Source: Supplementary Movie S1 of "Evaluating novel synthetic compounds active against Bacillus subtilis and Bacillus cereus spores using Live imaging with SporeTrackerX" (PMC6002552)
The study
The authors screen synthetic compounds for activity against bacterial spores, then film single spores with and without selected compounds and measure their behaviour with the image analysis software SporeTrackerX.

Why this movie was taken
It is the untreated control for the compound-treated movies. Bacillus subtilis strain 168 spores were heat activated (70 °C, 30 min) and placed on solid medium of tryptic soy broth with 1% agarose, plus the germinants AGFK (asparagine, glucose, fructose, potassium chloride), with no compound added. Culture was at 37 °C. A single phase-contrast view, 100x oil objective, no fluorescent marker; in the first frame the spores appear as bright objects. One frame per minute for 4.5 h (printed clock 0 to 270 min), played at 10 frames per second. Sample preparation took 10 min; whether the printed clock includes this is not stated. Scale bar 5 µm.

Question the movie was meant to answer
What do individual spores do over 4.5 h on this medium without any compound, when do changes occur, and how much do spores differ from one another?

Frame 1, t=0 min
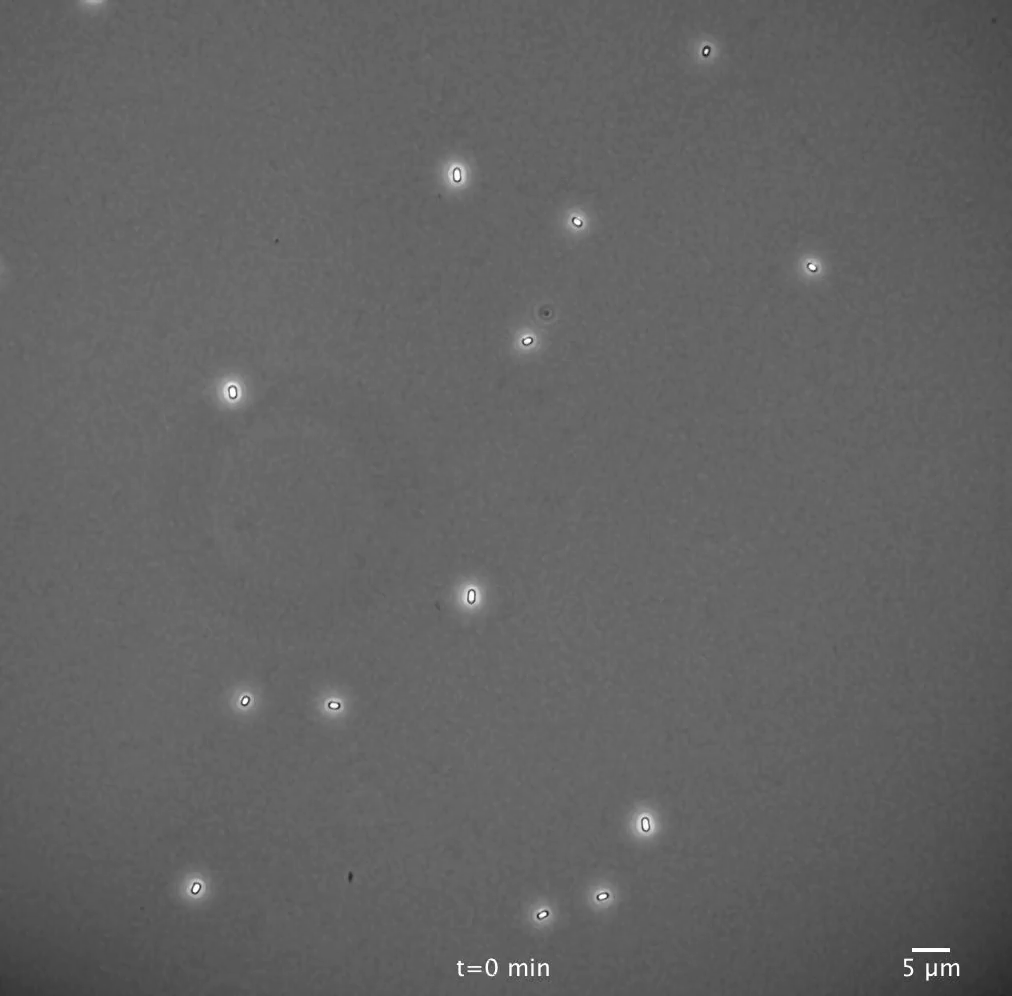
Each spore is a dormant *Bacillus subtilis* cell: a dehydrated core, packed with calcium dipicolinate (Ca-DPA), enclosed by an inner membrane, a thick peptidoglycan cortex and a protein coat. From other work, asparagine, glucose, fructose and K⁺ act together through the GerB and GerK receptors in the inner membrane, while L-alanine from the broth can also trigger GerA (PMC4366231). Triggered receptors lead to release of ions and Ca-DPA through SpoVA channels; CwlJ and SleB then degrade the cortex, so the core takes up water and swells. Metabolism and protein synthesis follow, and the cell must escape its coat before it can elongate and divide. The heat activation probably primed the receptors without itself breaking dormancy.

With no compound present, the movie tests how long each of these steps takes and how much it varies between genetically identical spores.

At clock zero 12 of the 13 spores fully in view have phase-bright cores, meaning they still have the high refractive index of a dry, Ca-DPA-filled interior. One small spore already shows only a small bright centre inside a dark body, so it has probably begun to release Ca-DPA and take up water before the first image. None has outgrown. They lie well apart, so each can be followed individually. They already differ in apparent size, some plumper and others smaller, though tilt or focus may contribute. Brightness cannot show whether some of the bright ones are already committed to germinate.

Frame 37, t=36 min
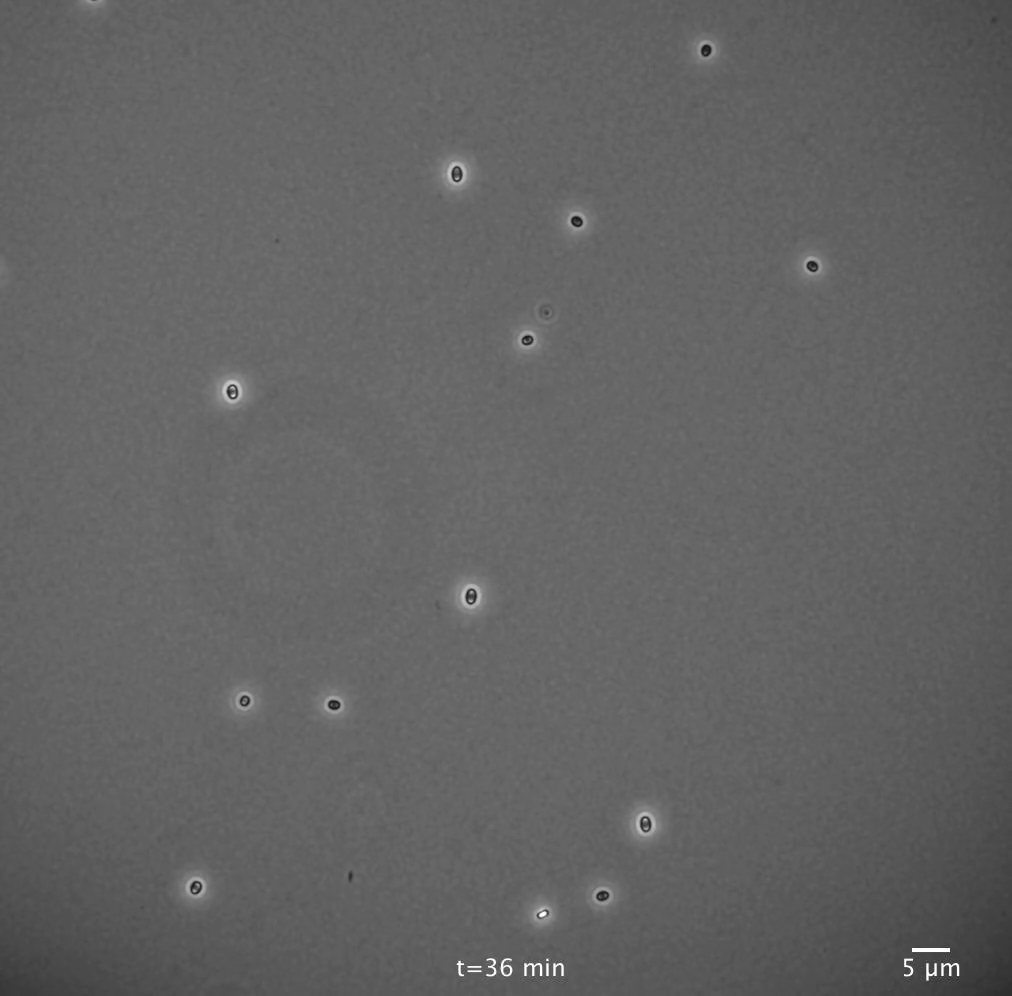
Twelve of the 13 spores have germinated, each losing the dry, Ca-DPA-filled state on its own schedule. Their cores turned from phase-bright to dark, as expected when Ca-DPA leaves through SpoVA channels and water replaces it. Two had darkened by 6 min, about half by 12 and most by 18; the last two finished by 24, and none followed before 36. Most of the variation so far therefore lies in the wait before release: once a spore starts, its main drop usually takes no more than a few minutes.

The germinated cells also look wider and rounder, which fits cortex hydrolysis by CwlJ and SleB letting the core swell. None has elongated or visibly left its coat, so they are probably restarting metabolism and protein synthesis.

The remaining bright spore lies beside one that germinated between 6 and 12 min, so local nutrient supply is an unlikely cause. It may have few germinant receptors, or be superdormant. Size alone does not predict the order.

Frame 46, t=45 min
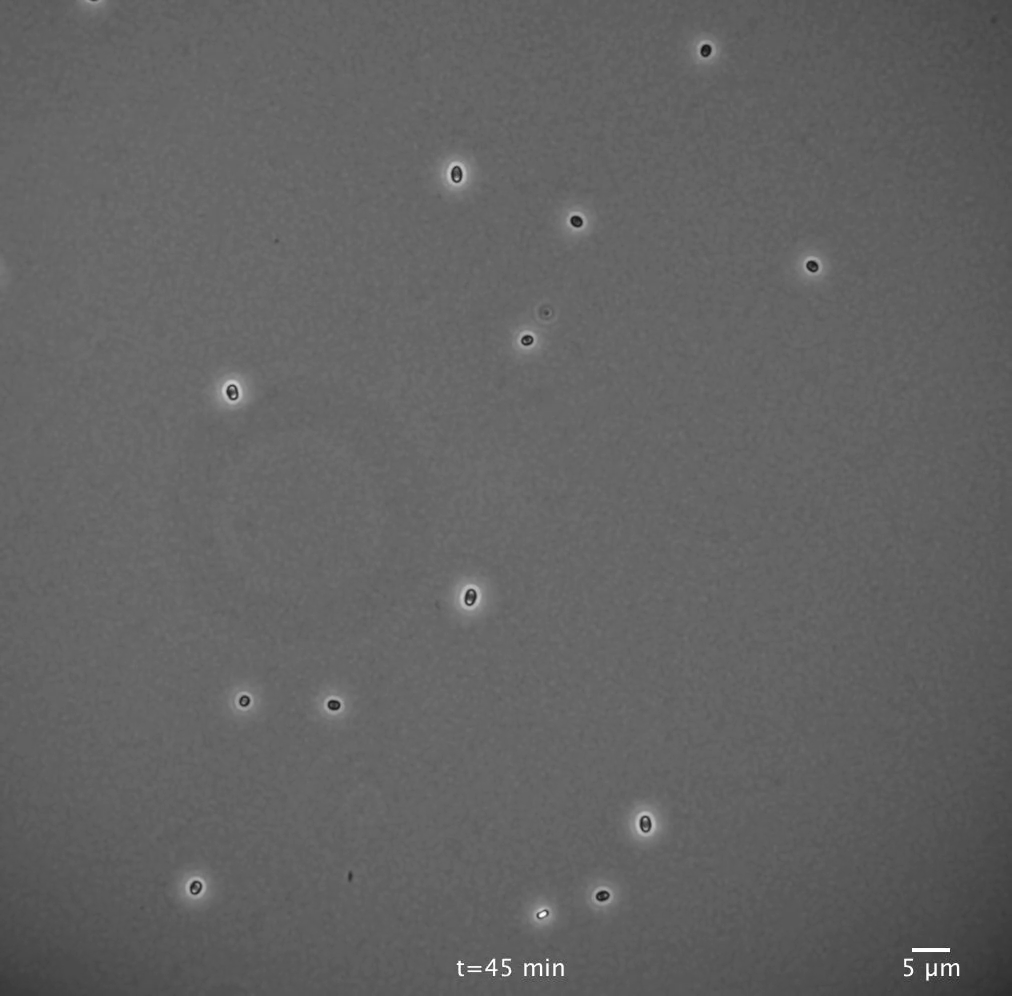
The 12 germinated cells are in the ripening period, the pause between rehydration and outgrowth, but they are already enlarging slowly. All remain dark, compact ovals inside their coats. Most lengthen by only a few percent between 36 and 45 min, and the plump cell furthest ahead by about 6%, while the spore that has not germinated does not enlarge. At least 39 min have passed since the two earliest darkened and about 21 since the latest, so reaching the phase-dark state is not enough for rapid elongation to begin. In other *B. subtilis* work, this time goes to rebuilding ATP, degrading stored small acid-soluble proteins for amino acids, and making RNA, protein and new wall material. Those processes are probably under way here, but phase contrast cannot show them.

In two of the plumper cells the dark body also turns by about 5° over these nine minutes. The protoplast is probably shifting as it presses on a loosening coat.

The thirteenth spore stays bright, so it still retains its Ca-DPA and dry core after 45 min with the germinants, which strengthens the case for superdormancy without proving it.

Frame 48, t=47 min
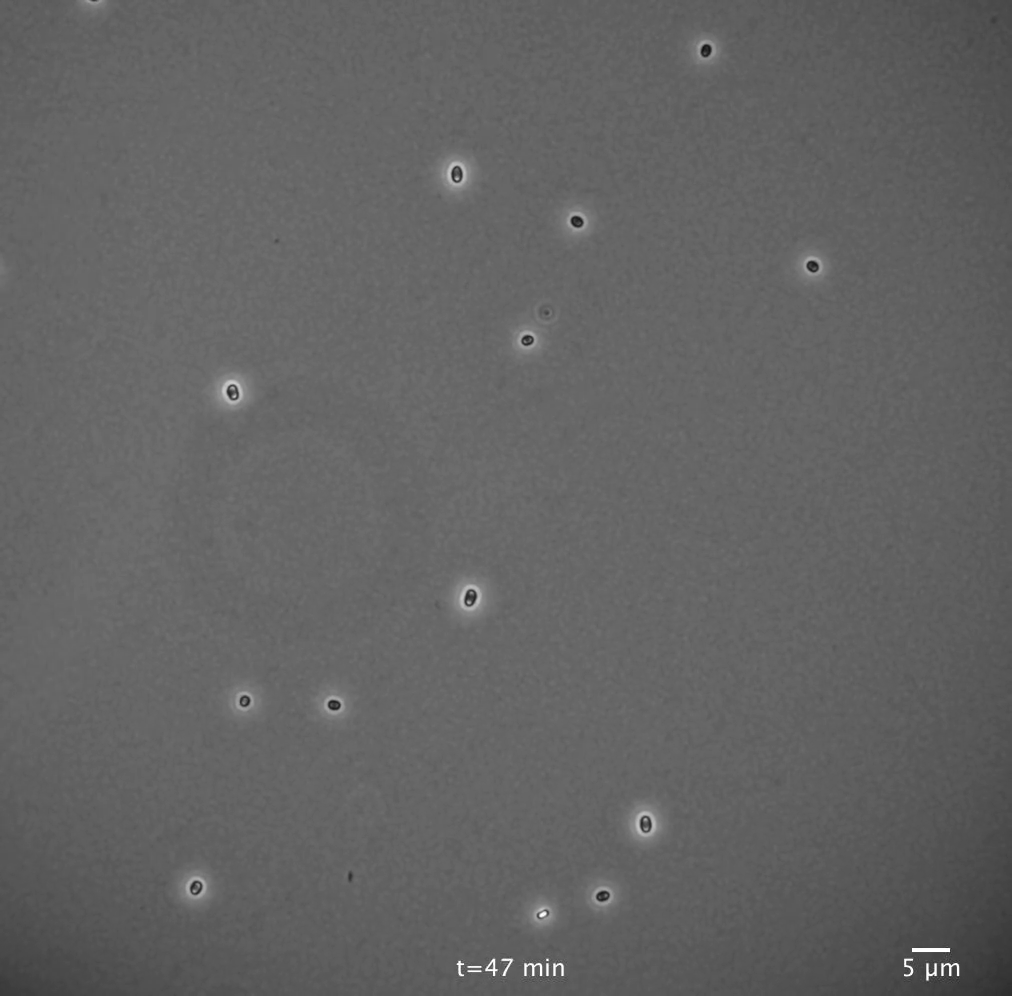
The germinated cells are still ripening: over these two minutes none of the 12 breaks its coat or regains brightness, and any extension is too small to separate from error in most of them. The earliest to rehydrate have now been dark for at least 41 min and the latest for about 23, so the pause before outgrowth already far outlasts the few minutes most cores took to darken. That fits a step limited by rebuilding metabolism and making protein rather than by water entry.

The most advanced plump cell continues its earlier trend: its dark body turns a few degrees further and lengthens by roughly another 2%. A body that keeps turning and extending in the same direction is more likely a growing protoplast pushing at its coat than a change of focus.

The thirteenth spore stays phase-bright and therefore still holds its dry, Ca-DPA-filled core. Its germinated neighbour, on the same medium, remains dark and compact.

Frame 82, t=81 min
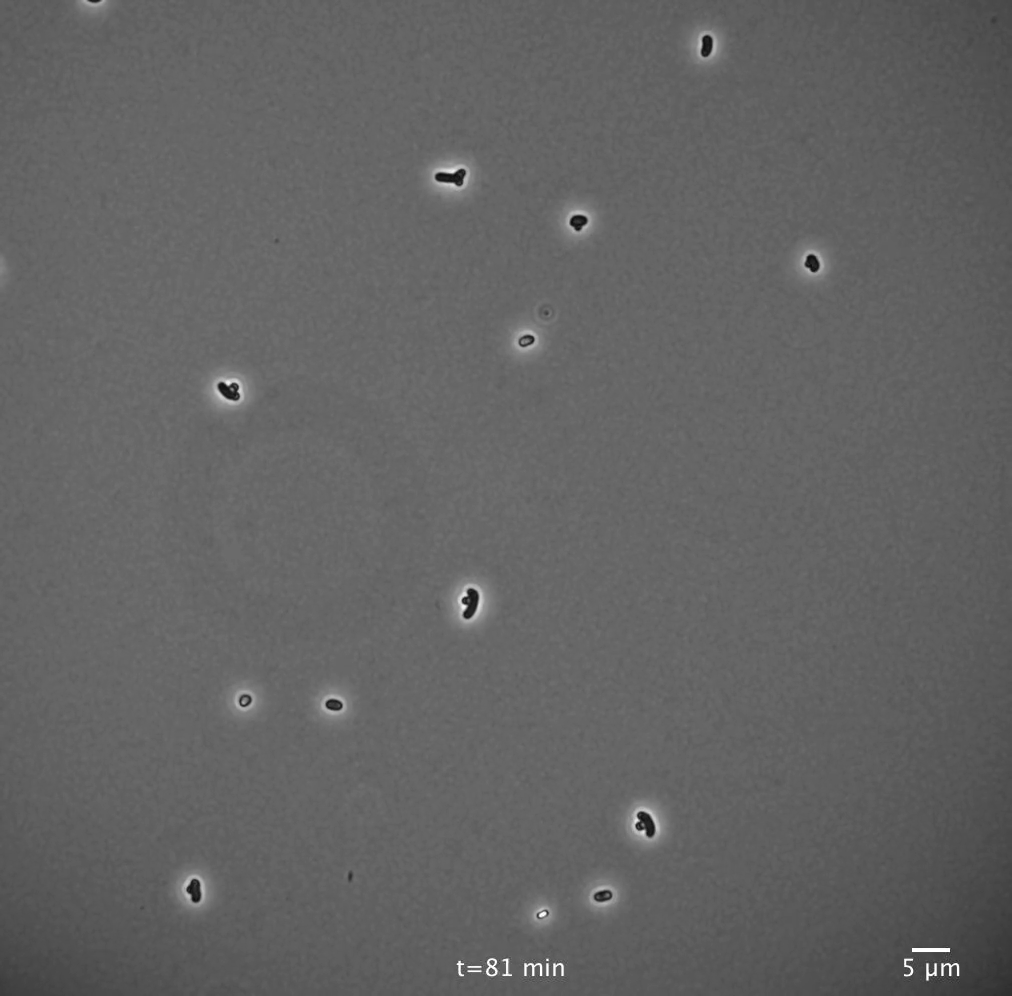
Outgrowth has begun: after the ripening pause, 8 of the 12 germinated cells have built enough new wall and turgor to deform or break their coats. Two plump cells change shape first, one bending from about 55 min and the other from about 58, and both are clearly irregular by 64; the others follow, three of them breaking out almost together around 70-72 and the last between 75 and 81. Size did not predict germination order, but the plumper cells lead here, perhaps because they carry larger stores.

The coat shapes the exit. One cell grows out as a straight rod, leaving a forked structure, probably the split coat, at one end. Two others bend around a remnant on their inner side, suggesting a side split that still tethers the middle. Elongation probably relies on MreB-guided wall synthesis; no division is visible.

Four smaller cells remain compact. Two have paler interiors within a dark rim, perhaps from further swelling inside intact coats, though focus could contribute. The thirteenth spore stays bright and dormant at 81 min.

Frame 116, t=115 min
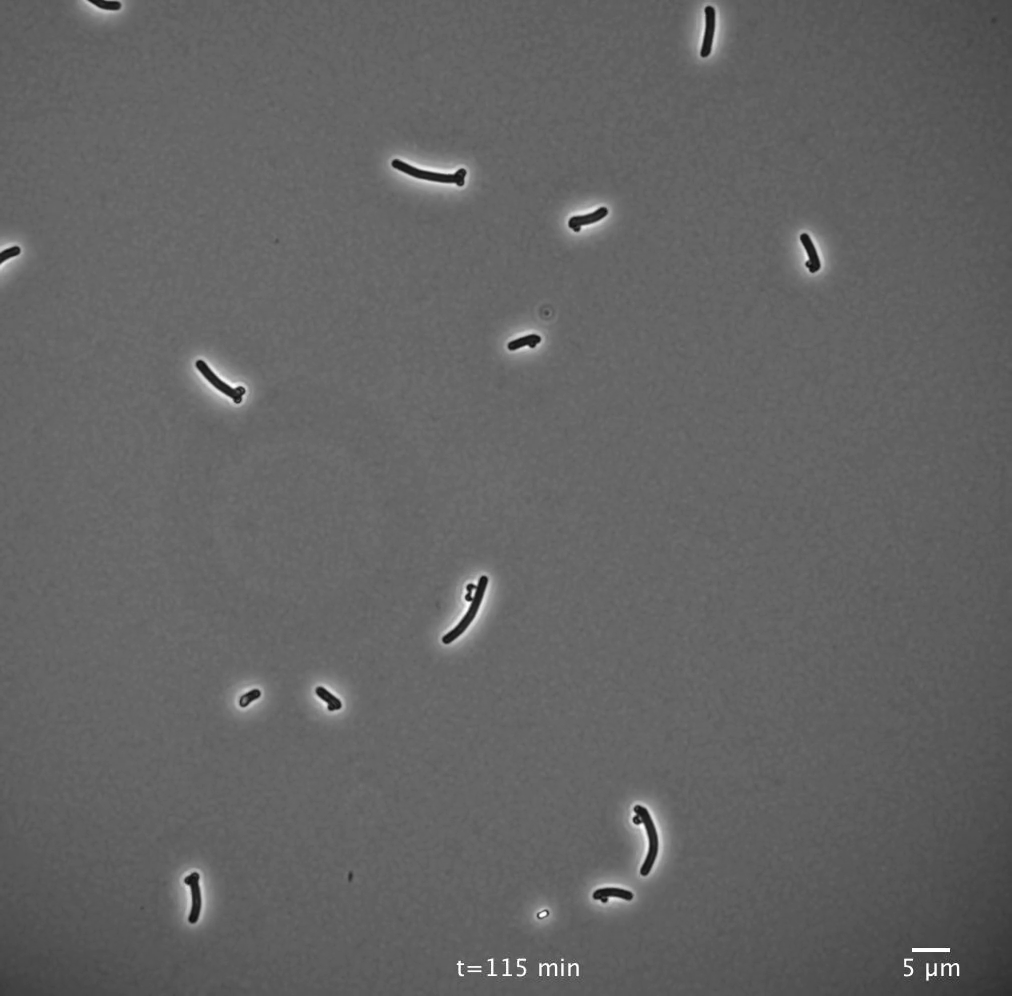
Outgrowth is now complete across the germinated group: the last four compact cells escape, so all 12 are elongating. Two break out by 87 min; the two paler ones follow between about 88 and 102, so their pale interiors marked a late stage rather than failure. In the smallest, a dark rod now leaves a pale end, probably the emptied coat. Outgrowth onset spans about 45 min, against roughly 20 for germination, so ripening now contributes more variation than the wait to germinate. The plumper cells still lead.

The longest cells have gone from about 4 to 11 µm in 34 min, equivalent to doubling roughly every 23 min, so they reach a fast growth rate almost as soon as they are free. Coat-bound poles stay nearly in place while free poles advance. *B. subtilis* inserts wall along its sides, so this probably reflects anchoring, not tip growth. One bent cell frees its second pole around 109–115, the coat still at its side.

No cell visibly separates, though septa could be hidden. The thirteenth spore remains dormant.

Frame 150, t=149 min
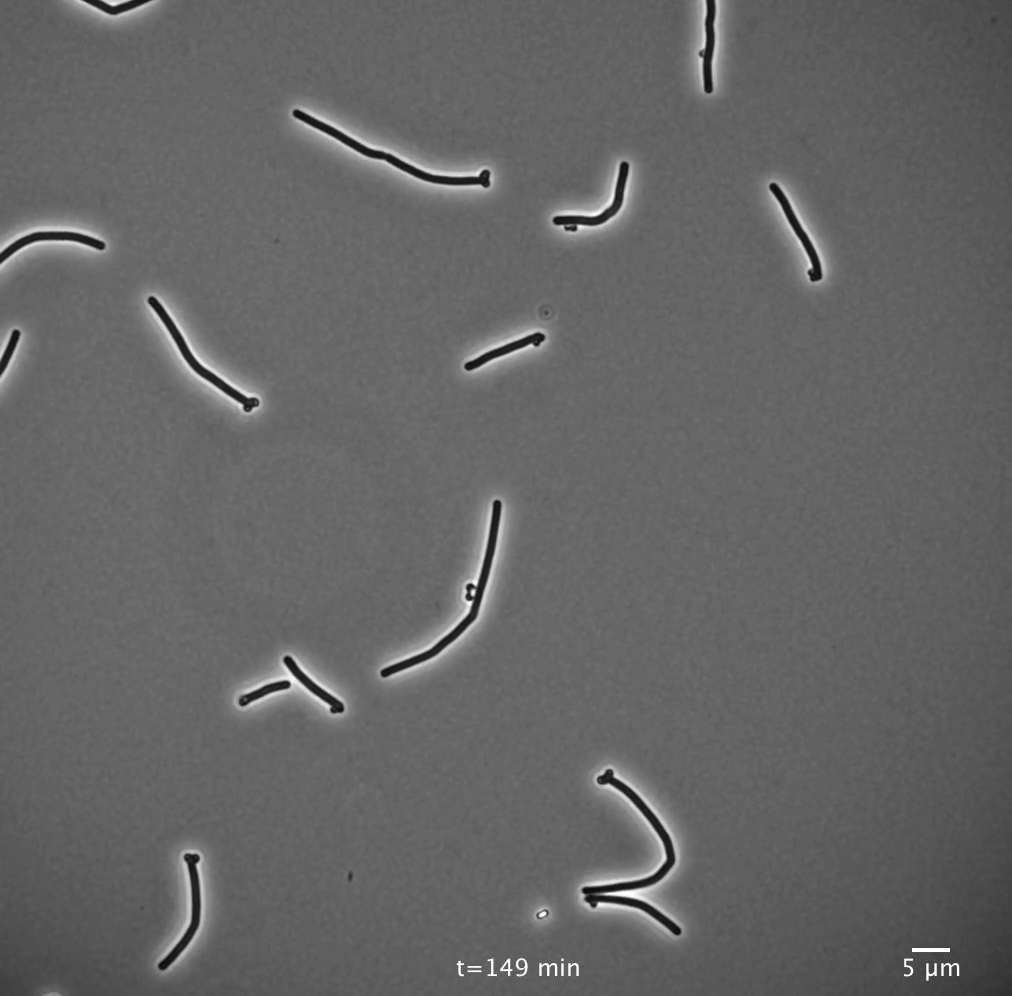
The 12 germinated cells are now in vegetative growth, and the early ones have probably become chains of several cells. The two longest go from about 11 to 30 µm in 34 min, doubling roughly every 23 min, the same pace as just after they left their coats. Growth therefore reached its full rate early. The later, smaller ones also more than double, so late outgrowth delayed them without stopping growth.

Chains in several places develop sharp angles where they had curved smoothly, most probably at completed septa acting as hinges. *B. subtilis* 168 daughters often stay linked until autolysins cut their shared wall; no daughter separates here, and phase contrast does not yet resolve septa.

One chain meets its neighbour around 121–126, then bends sharply as its pole slides along it, so growth exerts enough force to reshape both. Two more cells push their second pole past the coat. Some coat-bound poles also shift outward, so the anchoring I suggested is only partial.

The thirteenth spore stays phase-bright at 149 min, even with this growth nearby.

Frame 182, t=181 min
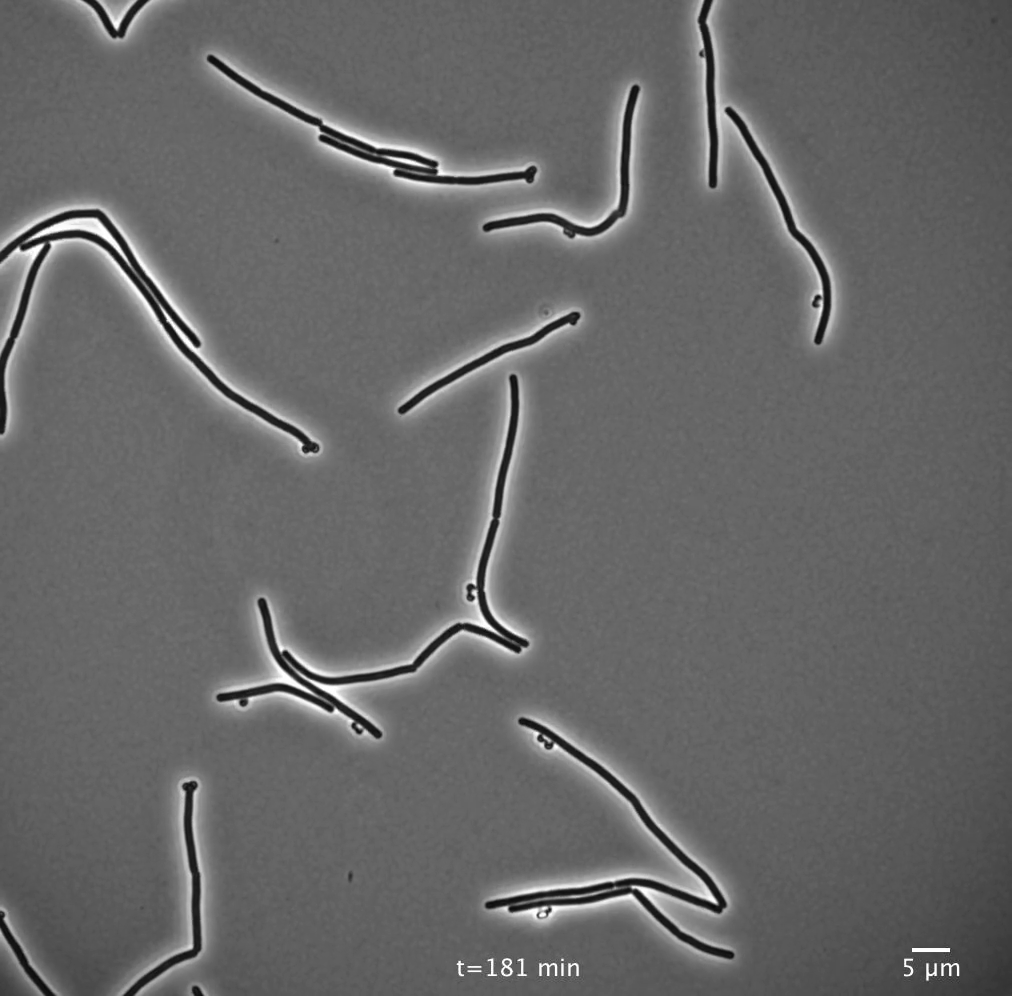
The lineages are still growing exponentially, but the chains are now coming apart. In the upper long chain a narrow notch, probably a maturing septum, shows by about 155 min; the joint there breaks at about 166, with new ends sliding past each other, and another breaks at about 174. This is the first clear evidence of completed division. Autolysins such as LytE, LytF and CwlS, which separate daughters in this species (PMC10653849), probably weakened the shared walls, while compressive growth against the agarose pushed the ends sideways. The central chain follows: its hinge sharpens from 165, then folds until two cells lie side by side, and by 181 their ends are offset by about 1 µm, so they are probably just parting.

The central chain lengthens from about 30 to 72 µm and the smallest cell from 6 to 15. Both double about every 24–26 min, so size differences now mainly preserve earlier delays. Several more cells push their second pole beyond the coat, and colliding chains align as they slide.

The thirteenth spore is now crowded by a neighbouring chain and its shed coat, whose halos add light. Its bright core inside a dark outline can still be made out, however, and nothing grows from it, so it is most probably still dormant.

